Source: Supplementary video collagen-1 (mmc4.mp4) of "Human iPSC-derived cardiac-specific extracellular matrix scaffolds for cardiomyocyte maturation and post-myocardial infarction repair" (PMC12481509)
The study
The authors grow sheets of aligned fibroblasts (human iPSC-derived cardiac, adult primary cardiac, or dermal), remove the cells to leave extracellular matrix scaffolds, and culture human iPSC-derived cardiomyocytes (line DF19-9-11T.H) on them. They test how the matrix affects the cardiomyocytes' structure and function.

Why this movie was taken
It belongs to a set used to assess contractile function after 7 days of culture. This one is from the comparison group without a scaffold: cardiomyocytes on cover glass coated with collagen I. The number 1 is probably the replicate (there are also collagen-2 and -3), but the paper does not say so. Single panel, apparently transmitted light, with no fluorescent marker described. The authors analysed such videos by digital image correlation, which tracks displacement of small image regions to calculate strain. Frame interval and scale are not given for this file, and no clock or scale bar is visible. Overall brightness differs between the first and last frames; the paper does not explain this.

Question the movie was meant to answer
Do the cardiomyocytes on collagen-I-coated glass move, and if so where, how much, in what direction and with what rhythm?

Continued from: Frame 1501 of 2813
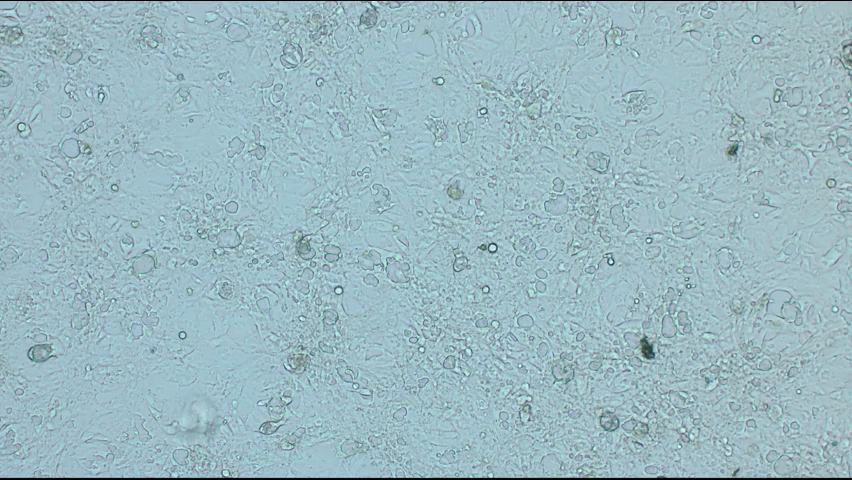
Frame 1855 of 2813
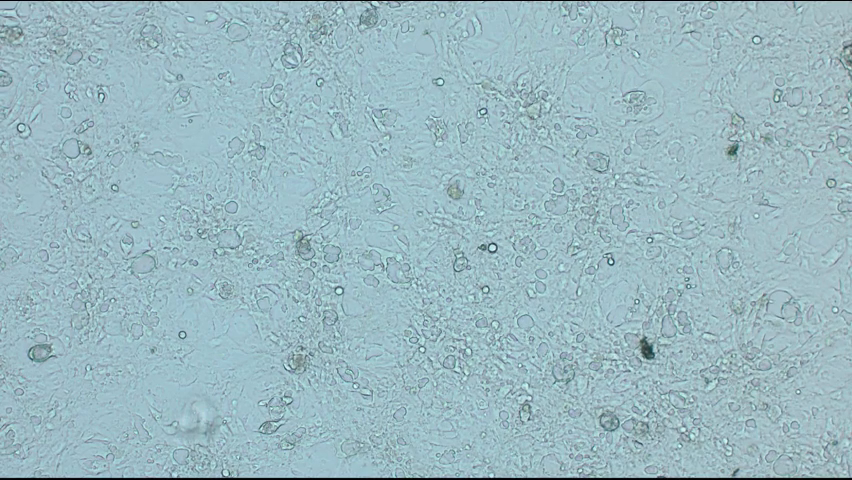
The cardiomyocytes contract six times in this interval, about 57 frames apart, and the interval closes as the next contraction begins. Their displacement and pattern remain as before, so the layer shows no fatigue. The granular rounded cell moves only slightly with each beat, while the dense clusters around it supply most of the motion.

The smooth and lobed bodies are tugged with the layer but do not swell, shrink or sprout new lobes. In other work, active blebs often grow and retract within about a minute as actomyosin reassembles beneath the detached membrane. If this is ordinary video speed, roughly a minute has passed since the start, so these bodies are probably not actively blebbing. Stable vacuoles, settled vesicles or dead-cell remnants fit better, though no marker distinguishes them.

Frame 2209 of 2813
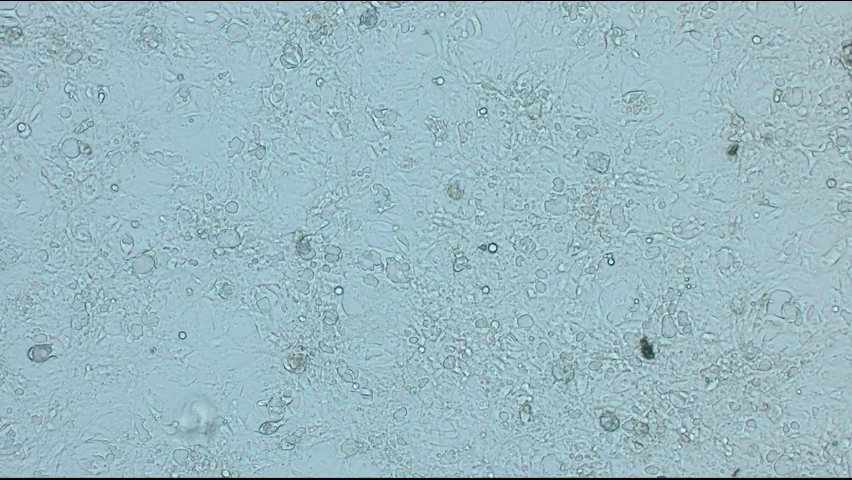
The cardiomyocytes contract seven times in this interval, counting the beat with which it opens, about 55 frames apart, and have relaxed again at its end. The aggregate with fanned processes moves with every beat, and the granular body in its flat surround and the lobed bodies beside the dense cluster regain their resting shapes and spacing afterwards. The slight softening of fine edges at the end is shared by the field and is not part of a beat.

Full relaxation after each beat bears on one way cells can fail. In other work, cardiomyocytes that become overloaded with calcium go into contracture, shortening and rounding up without relaxing. No spread cell here stays shortened or pulls off the collagen, so calcium removal appears to keep pace with this rate of beating. Some rounded cells could still have reached contracture before recording began.

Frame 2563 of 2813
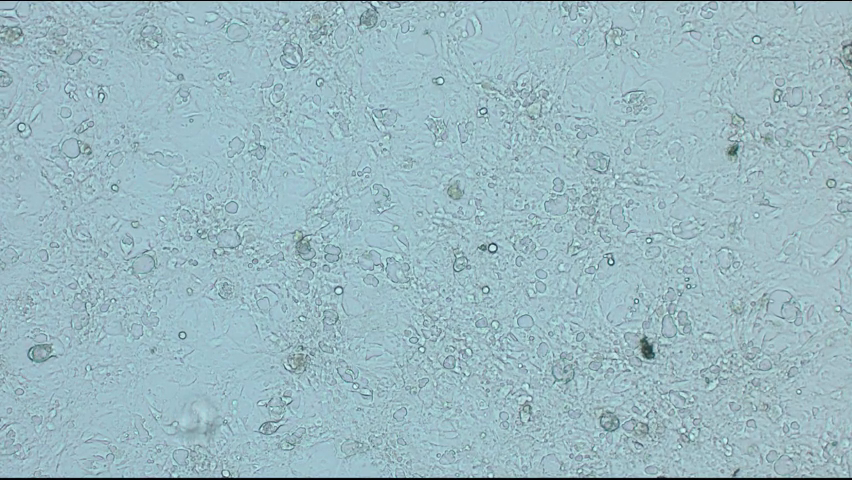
The cardiomyocytes contract six more times, about 56 frames apart, and rest at the end of the interval. The granular clump with radiating processes and the lobed bodies across the gap from it move in the same beats, though in different directions, and then return to register. Clusters on both sides of the gap therefore follow one rhythm.

The displacements stay small, typically a few percent of the width of a rounded body. Besides rigid glass and immature sarcomeres, the disordered layout may contribute. Where connected cells pull along different axes at once, their forces partly oppose each other, so myosin can raise tension with little net displacement. The many local pulls without a common axis fit this, but the share of each cause is a guess, since neither myofibril orientation nor force is visible.

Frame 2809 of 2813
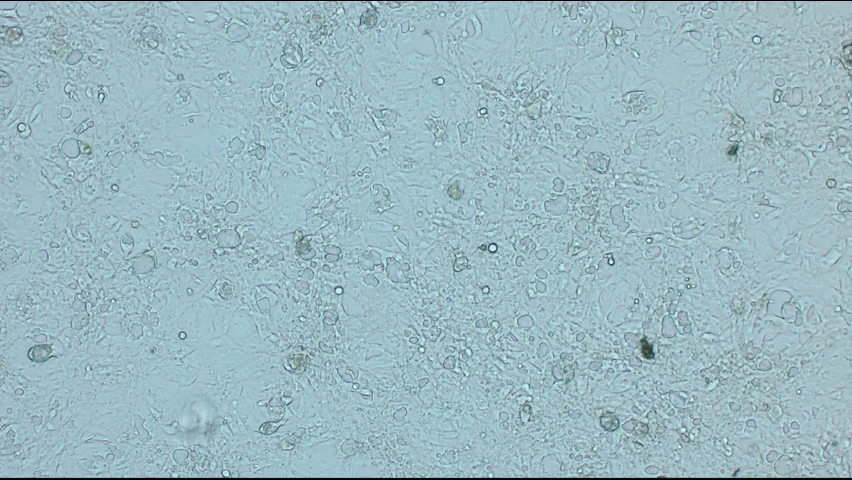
The cardiomyocytes contract four more times, about 60 frames apart, and are at rest when the recording ends, shortly before another beat would be due. The granular rounded cell in the central clearing, the fanned aggregate and the lobed bodies have returned to their resting shapes and spacing, so beating has left no lasting change in tension or attachment.

Across the recording the layer beats 50 times, on average every 56 frames, which would be about 27 to 32 beats per minute at 25 to 30 frames per second. Displacement neither grows nor fades, and almost every moving patch follows the same rhythm. This fits a coupled, spontaneously firing layer whose shortening is restrained by rigid glass and disorder. Calcium or voltage imaging would show where each beat starts and how it spreads. One field cannot show how collagen I itself affects the beating.

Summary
In other work, iPSC-derived cardiomyocytes fire spontaneously: calcium enters through L-type channels, the sarcoplasmic reticulum releases more, and its pump takes calcium back up (PMC3069979); troponin lets myosin pull on actin in between. Gap junctions spread excitation, while integrins anchor the cells, here to collagen on rigid glass that barely yields. After a week, these cells form a patchy, disordered layer of clusters, flat spread cells and many rounded or lobed bodies.

The layer beats rhythmically throughout, 50 times in 2813 frames. The first beat begins just before frame 19, at frames 11–16, during the strong brightening of the recording, and the second between frames 66 and 71. Each contraction develops within about five frames, relaxes over roughly 20, and is followed by about 30 frames of rest. Clusters draw together while parts of the smoother areas are stretched. Afterwards the cells return to the same positions, so resting tension and attachment stay visibly steady. The size of the beats does not change over the recording. Calcium, voltage and force were not measured.

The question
Yes, the cardiomyocytes move. Roughly two thirds of the field shifts measurably with each beat, most in the dense clusters and around aggregates and least at some large smooth bodies and the granular rounded cell. The shifts are small, typically a few percent of the width of a rounded body and at most about a tenth for a small one; local strain is roughly half a percent, the same order as reported for this line on fibroblast matrix (PMC10669368). Neighbouring patches move in different directions, with no shared axis.

The rhythm is one beat every 56 frames on average, with gaps of about 45 to 70. At 25 to 30 frames per second, which is an assumption, that is about 27 to 32 beats per minute. The variation fits spontaneous firing better than fixed pacing. Two other collagen fields also beat, about every 57 and 41 frames, and one scaffold field (hpsc-1) about every 54. Real times and distances need the missing frame interval and scale, and these few fields cannot show what collagen I does to beating.

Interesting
1. Clusters separated by smoother gaps follow one rhythm for 50 beats, and no patch was found beating alone between them. Flat cells whose thin processes cross some gaps may carry the excitation and the pull. I am confident of the shared rhythm, fairly sure that spread cells bridge gaps, and unsure of their type. Troponin T, vimentin and connexin-43 staining, with calcium imaging across gaps, would test this.

2. In part of the layer, a patch is pulled one way at the start of a beat and then displaced past rest the other way (frames 16–31, 71–81). Neighbouring groups may peak or relax at different times, or stretched tissue may recoil. I am confident of the reversal but not of its cause. Faster recording with voltage imaging, and traction measurement on a soft gel, would separate these.

3. Many smooth or lobed bodies are tugged with the beats but neither swell nor retract through the recording, and granular bodies sit within broad, flat surrounds. They could be vacuoles, old blebs, dead-cell remnants or engulfed debris. I am moderately confident that the smooth ones are not actively blebbing, but uncertain what any of them are. Membrane, lysosomal and viability dyes, annexin V and confocal sections would help.

